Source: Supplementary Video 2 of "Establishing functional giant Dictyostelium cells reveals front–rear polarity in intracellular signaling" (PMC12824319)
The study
The authors enlarge cells of the social amoeba Dictyostelium discoideum by partly blocking cytokinesis, giving multinucleated giant cells, and use fluorescent probes to study signalling inside single living cells.

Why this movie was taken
It is part of the basic check of how the enlarged cells behave. Wild-type AX2 cells express the calcium sensor GCaMP6s (brighter when cytosolic calcium rises). Giant cells were made by shaking culture with blebbistatin, a myosin II inhibitor; not every cell enlarges, so giant and normal-sized cells share the field. For signalling experiments the cells are starved in buffer without blebbistatin for more than 7 h, then filmed on a spinning disk confocal. There is a single panel in false colour; no colour key is given, but it appears to run from dark blue (dim) through green and yellow to white (bright). The meaning of the three white boxes is not stated. The printed clock runs from 00:00 to 28:10, read as min:s, which fits about 5 s per frame. Scale bar 50 µm.

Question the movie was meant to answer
Does the calcium signal change over time in giant and normal-sized cells, and if so, when and in which cells?

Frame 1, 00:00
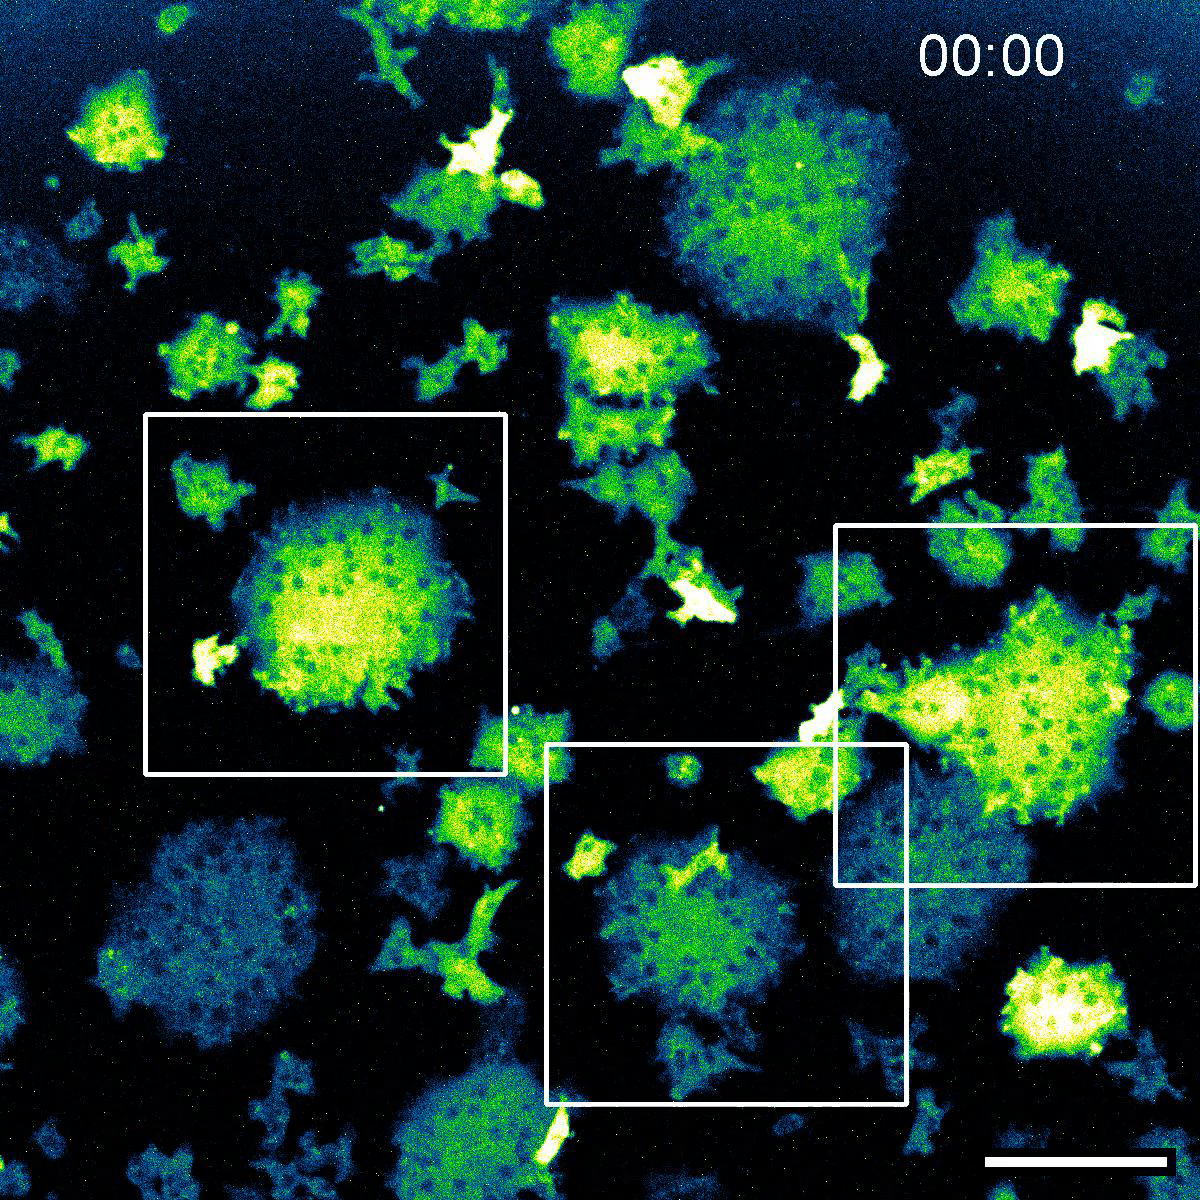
These are starved Dictyostelium amoebae, in which cytosolic calcium is set by the balance between entry and store release on one side and pumps that return it to stores or export it on the other. In starved cells generally, secreted cAMP binds surface receptors, which trigger calcium rises and further cAMP release, so signals can pass between cells in pulses minutes apart. The movie asks whether this excitability survives when one cytoplasm becomes very large. Blebbistatin blocked myosin II, so nuclei divided without the cell splitting. The resulting giants span roughly 50–65 µm, beside ordinary cells of about 10–20 µm. The small dark holes spread across the giants are probably nuclei excluding GCaMP6s, though some could be vacuoles.

At this moment the population is heterogeneous: some giants are dim and others bright, and several small cells are close to saturation. One frame cannot separate calcium from probe expression or cell thickness; the brighter centres of some giants, fading toward flat margins, may simply be thicker cytoplasm. Ragged edges and elongated small cells suggest active protrusion and adhesion. No shared calcium state is evident, so this serves as the baseline: a real signal must appear as a change within the same cell.

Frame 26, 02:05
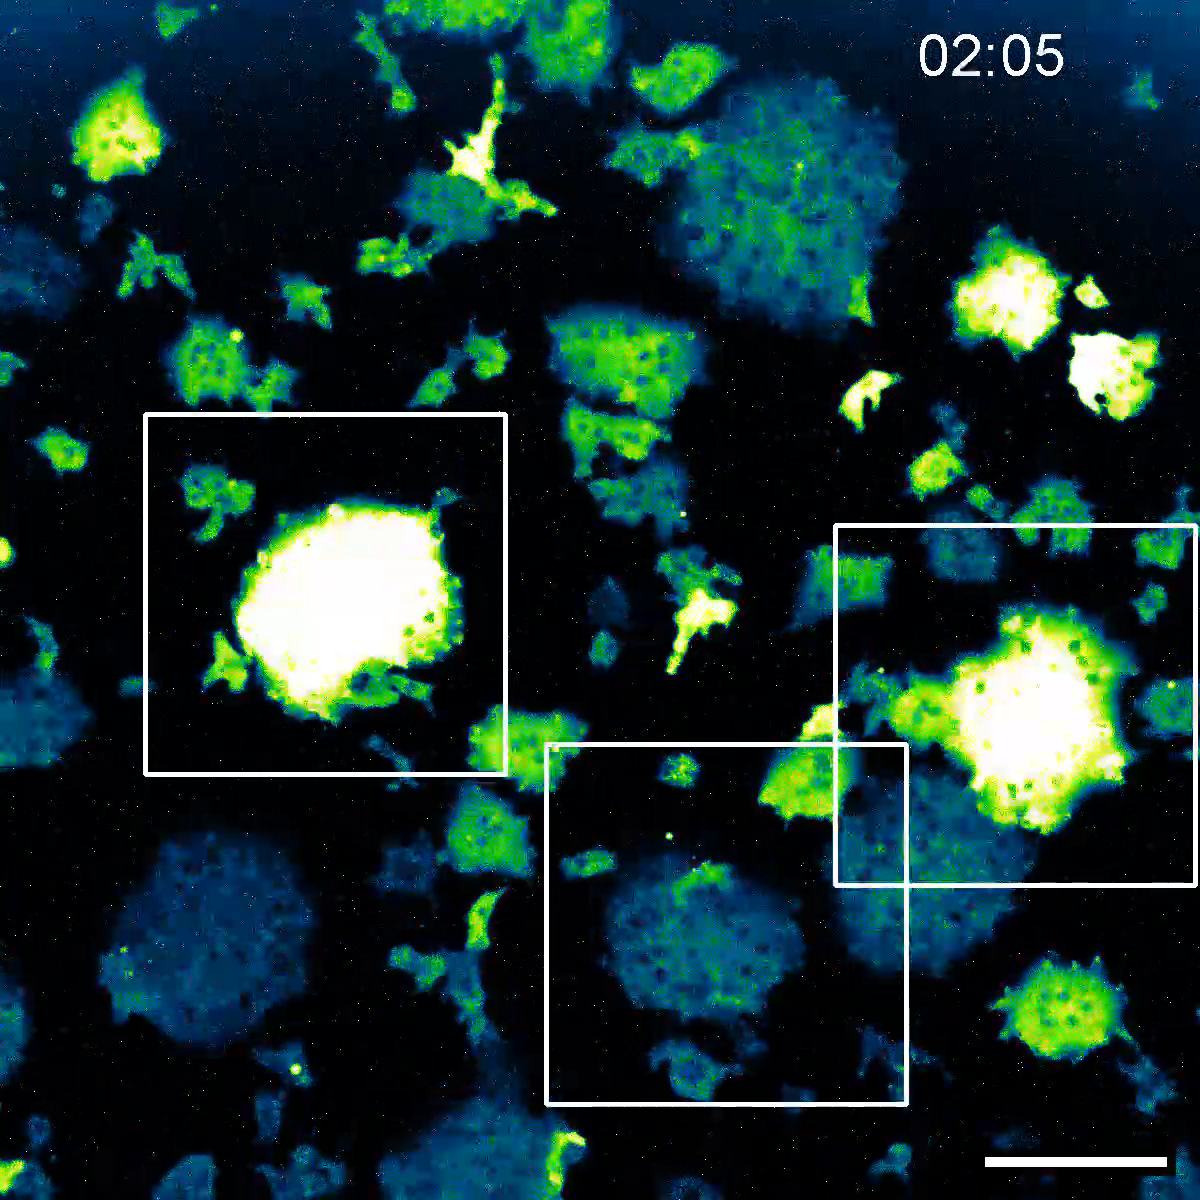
The giants fire calcium transients one after another, so a very large shared cytoplasm is still excitable. For the first minute most giants change little. The giant at the bottom edge then saturates by 01:20, the lower-box giant by 01:25, the lower-left giant is bright by 01:30, the right-box giant and a large cell at the left edge by 01:35, the left-box giant by 01:40, and the top giant and the dim giant touching the right-box one by 01:50. Most single rises last only about 10–15 s at half height, with little change in outline, which indicates calcium rather than probe expression or thickness. Probably entry or store release floods the cytosol, then pumps clear it.

Apart from the dim giant, the order follows position from the bottom of the field upward at about 550 µm/min. That fits a cAMP wave relayed between cells, although cAMP is not seen here. The dim giant is out of place: it lies between two early responders yet fires last, so cells also differ in delay. The left- and right-box giants fire again at 02:00, about 25 s after their first peak, and are still saturated at 02:05; the left-box rise is the stronger of its two. A mid-sized cell at upper right saturates only at 02:05. Some small cells flash, such as the one beside the left-box giant, but many stay steady.

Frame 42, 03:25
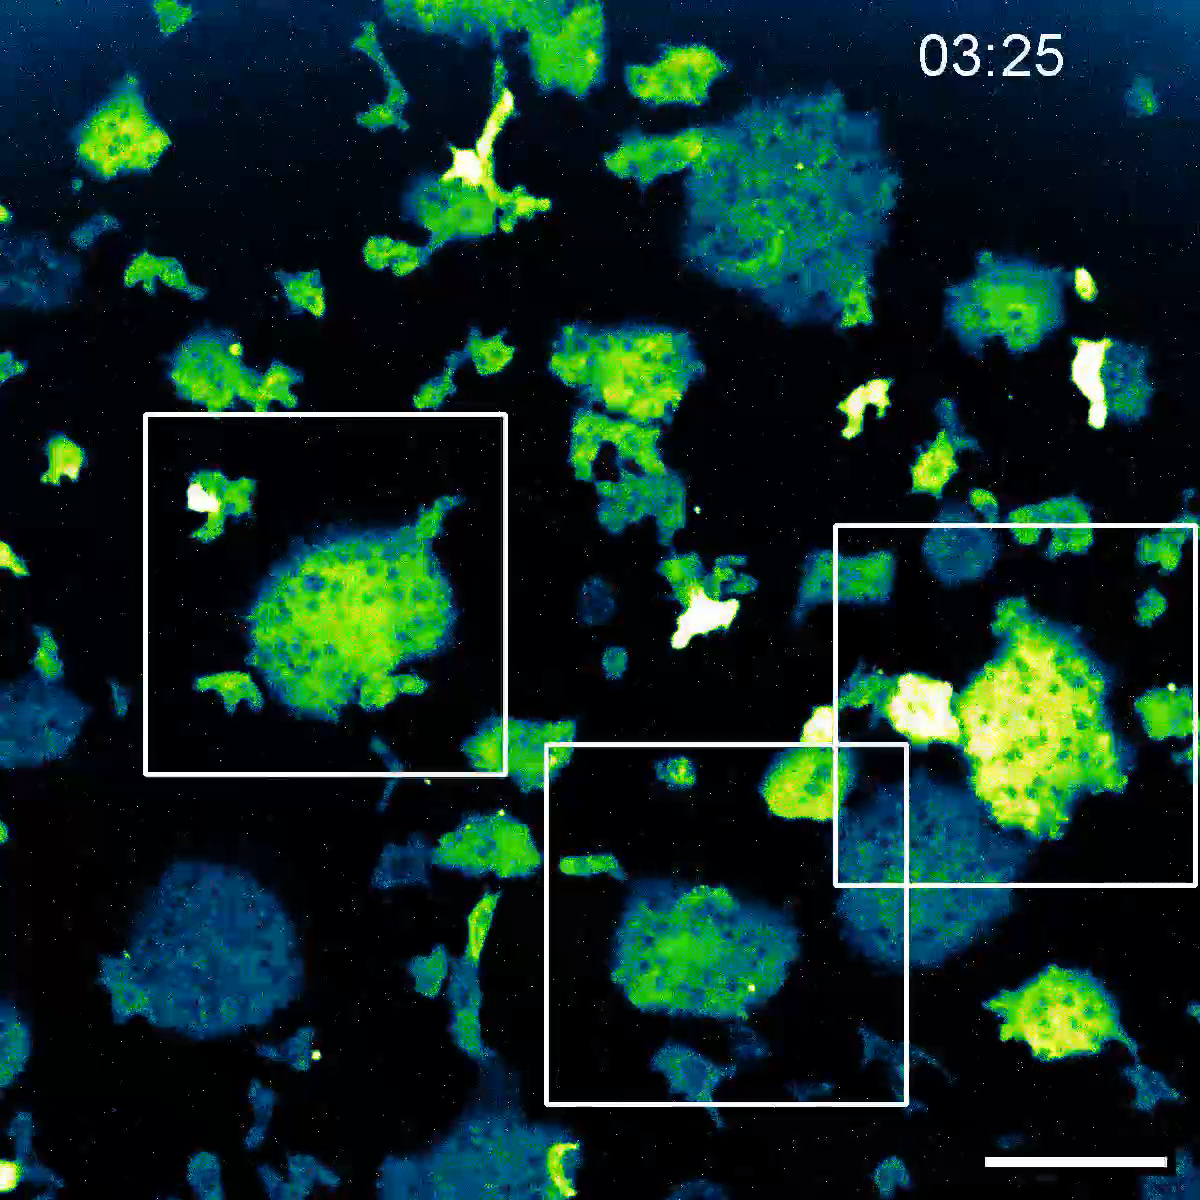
The giants have cleared their calcium load and are in a quiet phase, while individual smaller cells fire on their own schedule. The right-box giant drops from saturation by 02:15 and the left-box giant by 02:20, and their GCaMP6s-excluding holes become visible again. Removal across such a large cytoplasm is therefore fast, probably through pumps acting over the whole surface and internal stores. The lower-box, lower-left and left-box giants first sit below their signal before the burst, then start to recover by about 03:00–03:25. Pumps may briefly over-clear calcium before entry balances them, although slight drawing in of the lower-box giant could add thickness.

The mid-sized cell at upper right falls more gradually, over about 40 s. A cell at the top edge flashes around 02:20. By 03:25 a small cell in the left box and the one touching the right-box giant are saturated. The near side of that giant brightens with its neighbour at 03:20, while its centre barely changes. Calcium may therefore rise locally inside a giant next to an active cell, without spreading through the shared cytoplasm; some overlap of the two cells is also possible.

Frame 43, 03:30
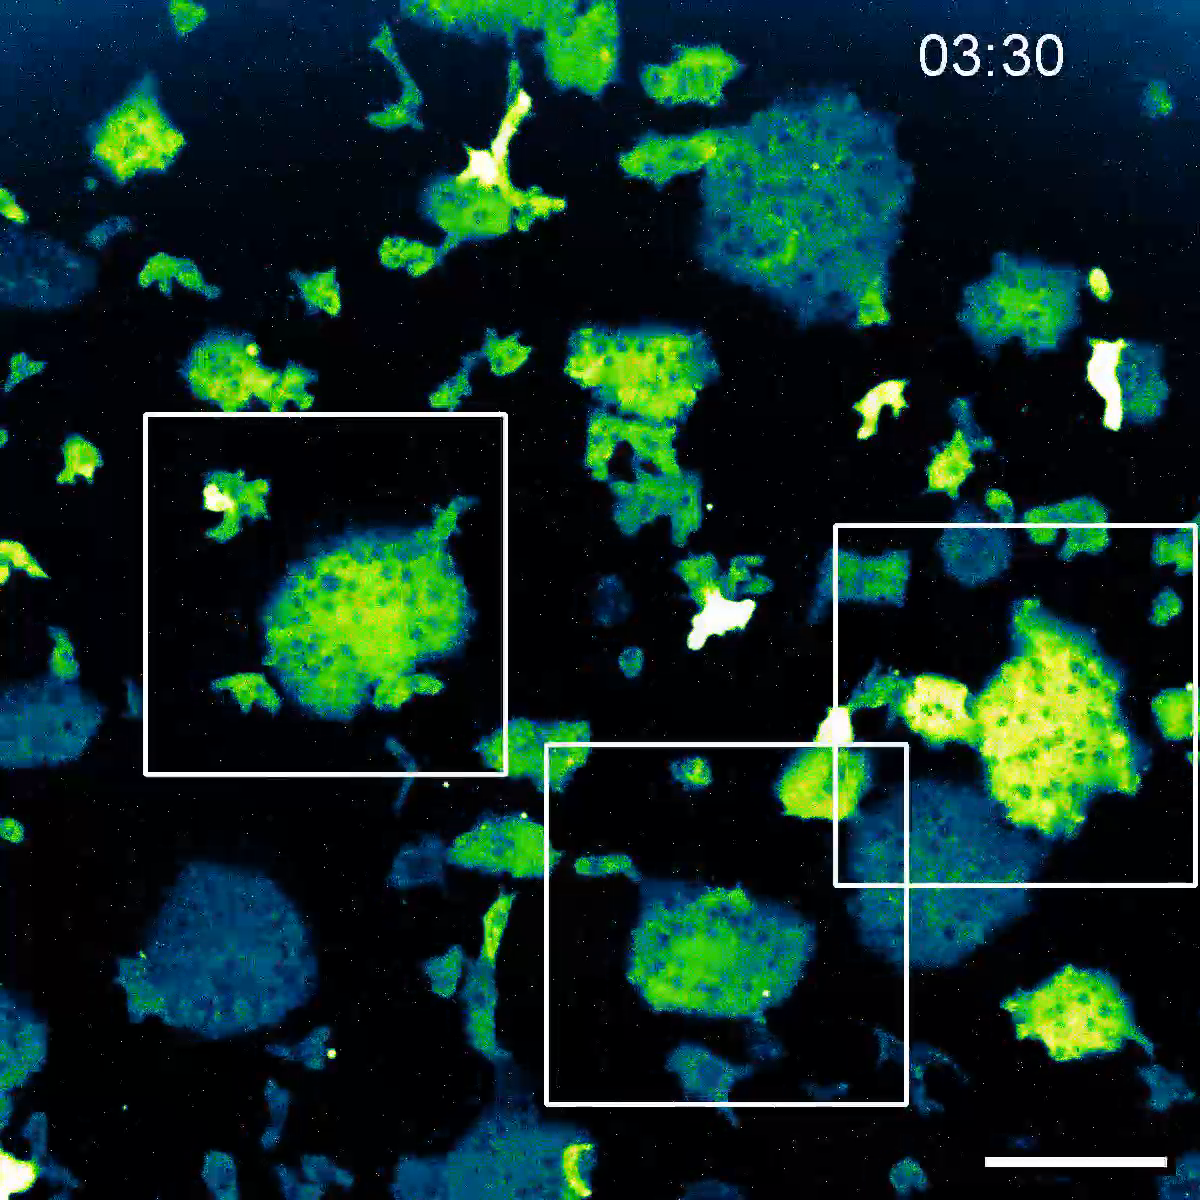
The cell touching the right-box giant is already clearing its calcium. Within 5 s its GCaMP6s signal drops from saturation, and the dark holes inside it, probably nuclei, become clearer. The small bright cell in the left box also fades. Both had peaked by 03:25, so these are falling phases, in which removal by pumps probably now exceeds entry or store release.

The near side of the right-box giant fades together with its neighbour while its centre hardly changes, so the brief local rise has not grown into a whole-cell transient. The lower-box giant brightens a little further, back to about its level before the burst, which looks like continued recovery. Several small cells, including those at upper right and near the centre, remain saturated. That could be sustained calcium or simply abundant probe, since saturation hides modest changes.

All cells shift together by about 4 µm, which is a stage or field displacement rather than migration.

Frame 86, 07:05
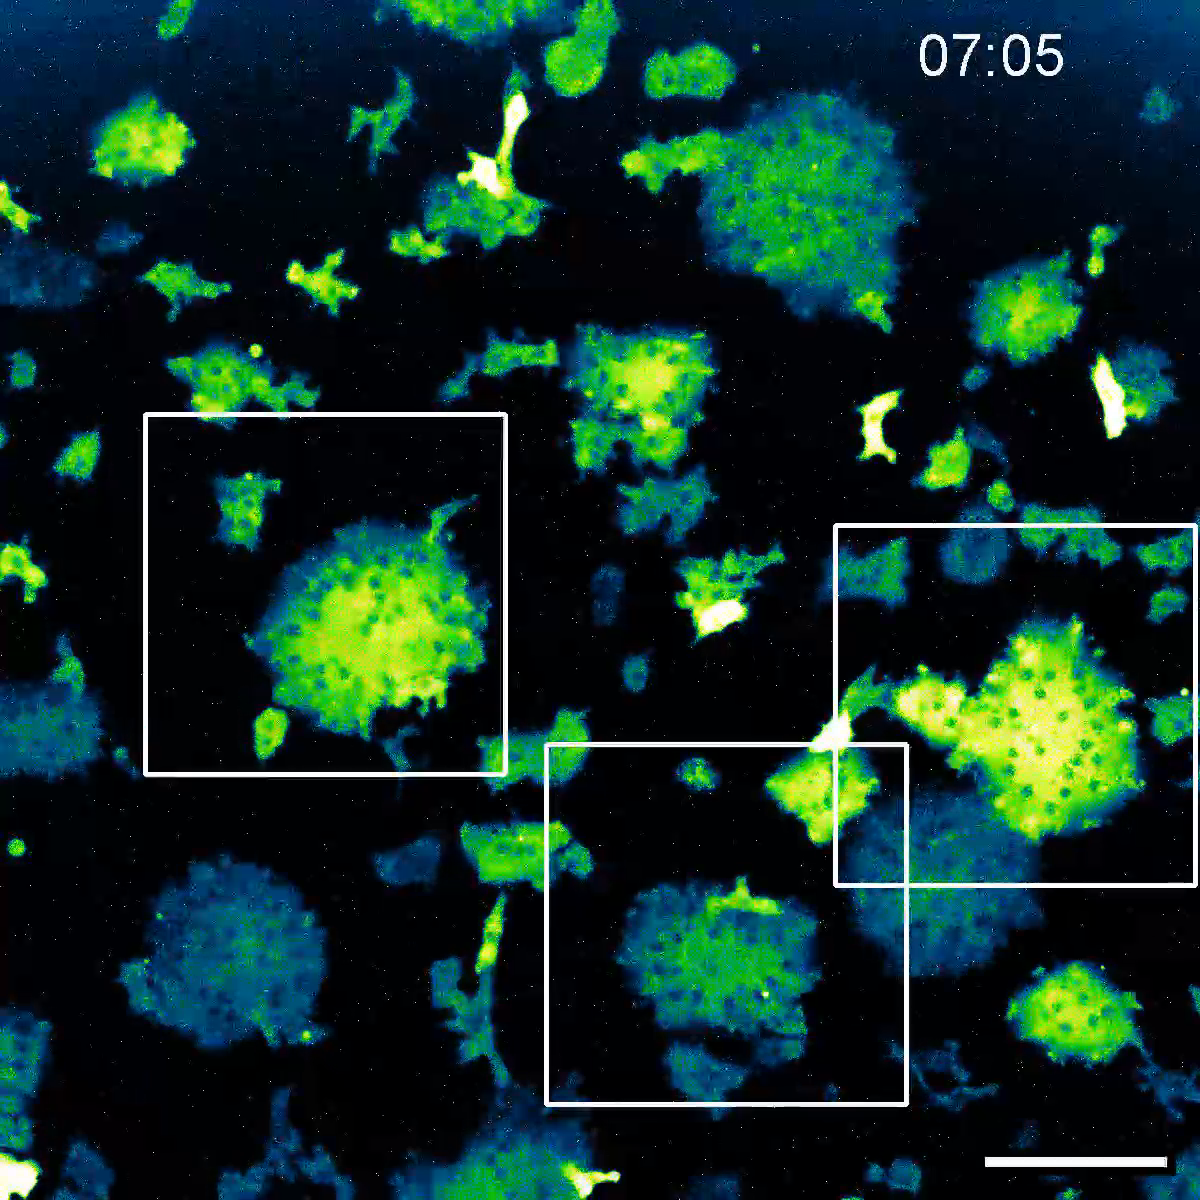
Smaller cells keep firing separately, while the giants show only weak or local calcium rises. The lower tip of the right-box giant, or a small cell pressed against it, flashes at 03:40 without the rest of the giant following. The lower-box giant brightens throughout its centre at 06:15–06:25 and recovers within about 15 s, with no other giant firing beside it. It is far weaker than in the burst, but it shows that a giant can also fire alone.

The small cell at the upper-right margin of the left-box giant saturates around 04:05 and is dim by 04:25; another at its lower margin does so around 06:30 and has recovered by 07:05. The giant beside them shows only modest shifts, so contact does not simply pass a whole-cell signal on. A mid-sized cell at lower right saturates at 03:50.

Some cells fire more than once: the small cell just above the left box is bright at 04:40, 05:35 and 05:55, the mid-sized cell at upper left at about 04:35, 05:35 and 06:35, and the one above centre at 05:15 and 06:25. Refilled stores and recovered channels probably permit this repetition, but the differing timings give no sign of a shared cAMP pulse.

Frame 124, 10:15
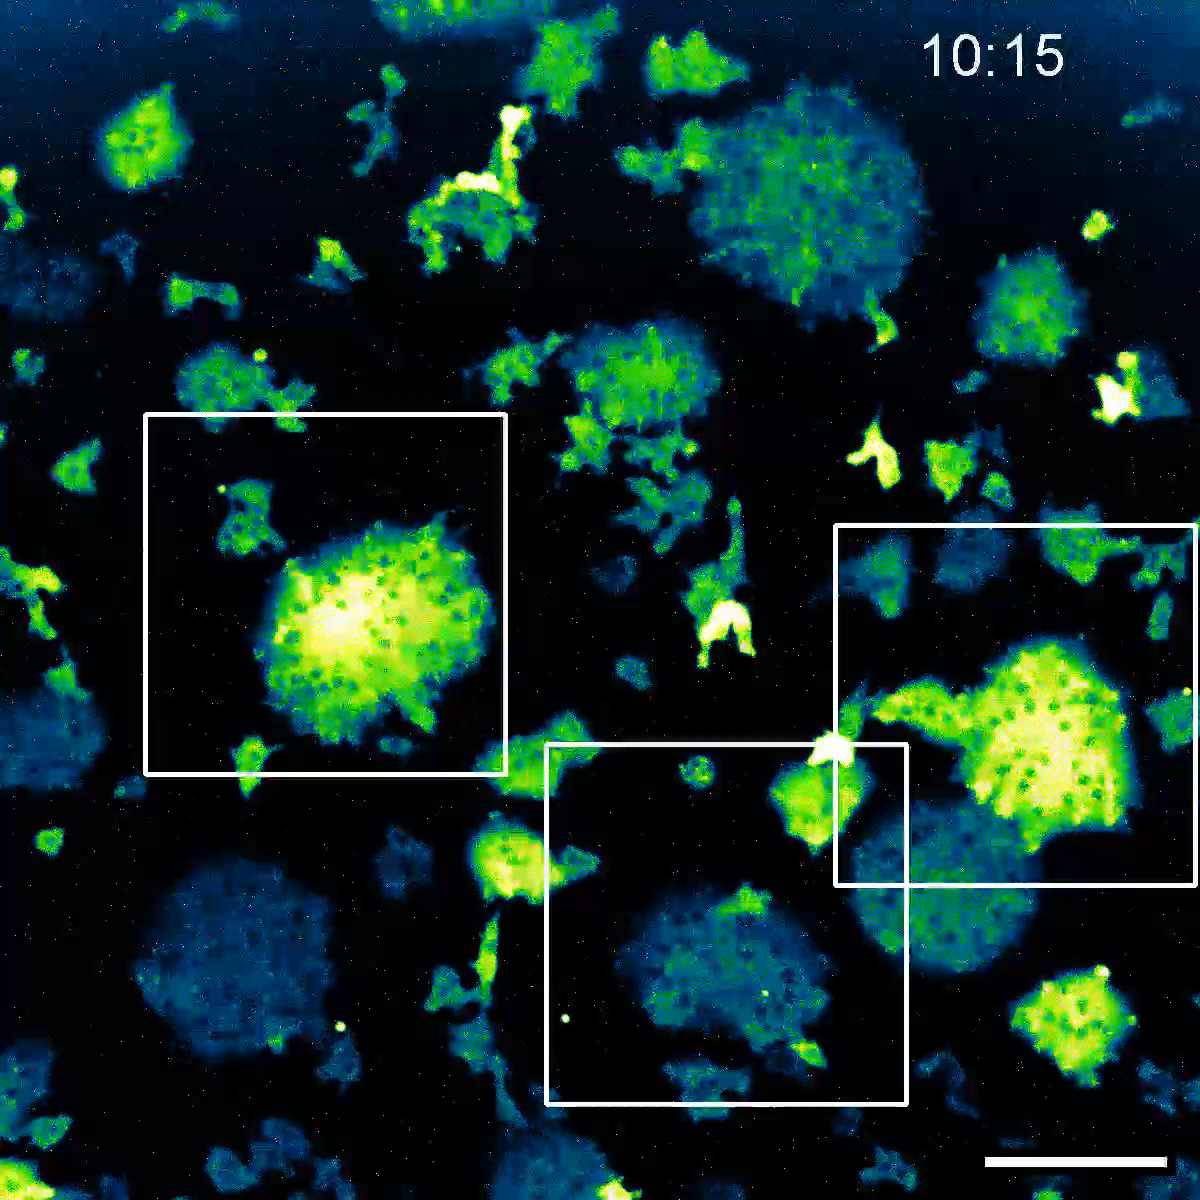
The giants fire a second calcium burst in almost the same order as the first, so their excitable machinery has reset and a shared stimulus becomes likely. The bottom-edge giant fires at 09:35, the lower-box giant at 09:40–09:45, the lower-left giant at 09:45, the right-box giant at 09:50, the left-box giant at 09:55, the top giant at 10:00–10:05 and the dim giant touching the right-box one last, at 10:05. Most rises last 7–15 s at half height with little change in outline, so they are calcium transients, not thickening. The left-box giant is rising again by 10:15, about 20–25 s after its first peak, as it did in the first burst.

Each giant fires about 8 min 13 s after its first onset. This is somewhat longer than the five to six minutes reported for calcium and cAMP oscillations in early aggregation (PMC9300675, PMC6345914), but a relayed cAMP wave would explain both the rhythm and the repeated bottom-to-top order. Most giants that are not saturated reach a lower peak than in the first burst, and several then fall below their earlier level, perhaps because pumps briefly outpace entry.

Before the burst, the right-box giant brightens alone near 07:55 and the left-box giant near 08:45. Smaller cells keep their own timing: one at the left edge of the lower box flashes at 09:10, while the mid-sized cell against it brightens at 10:10.

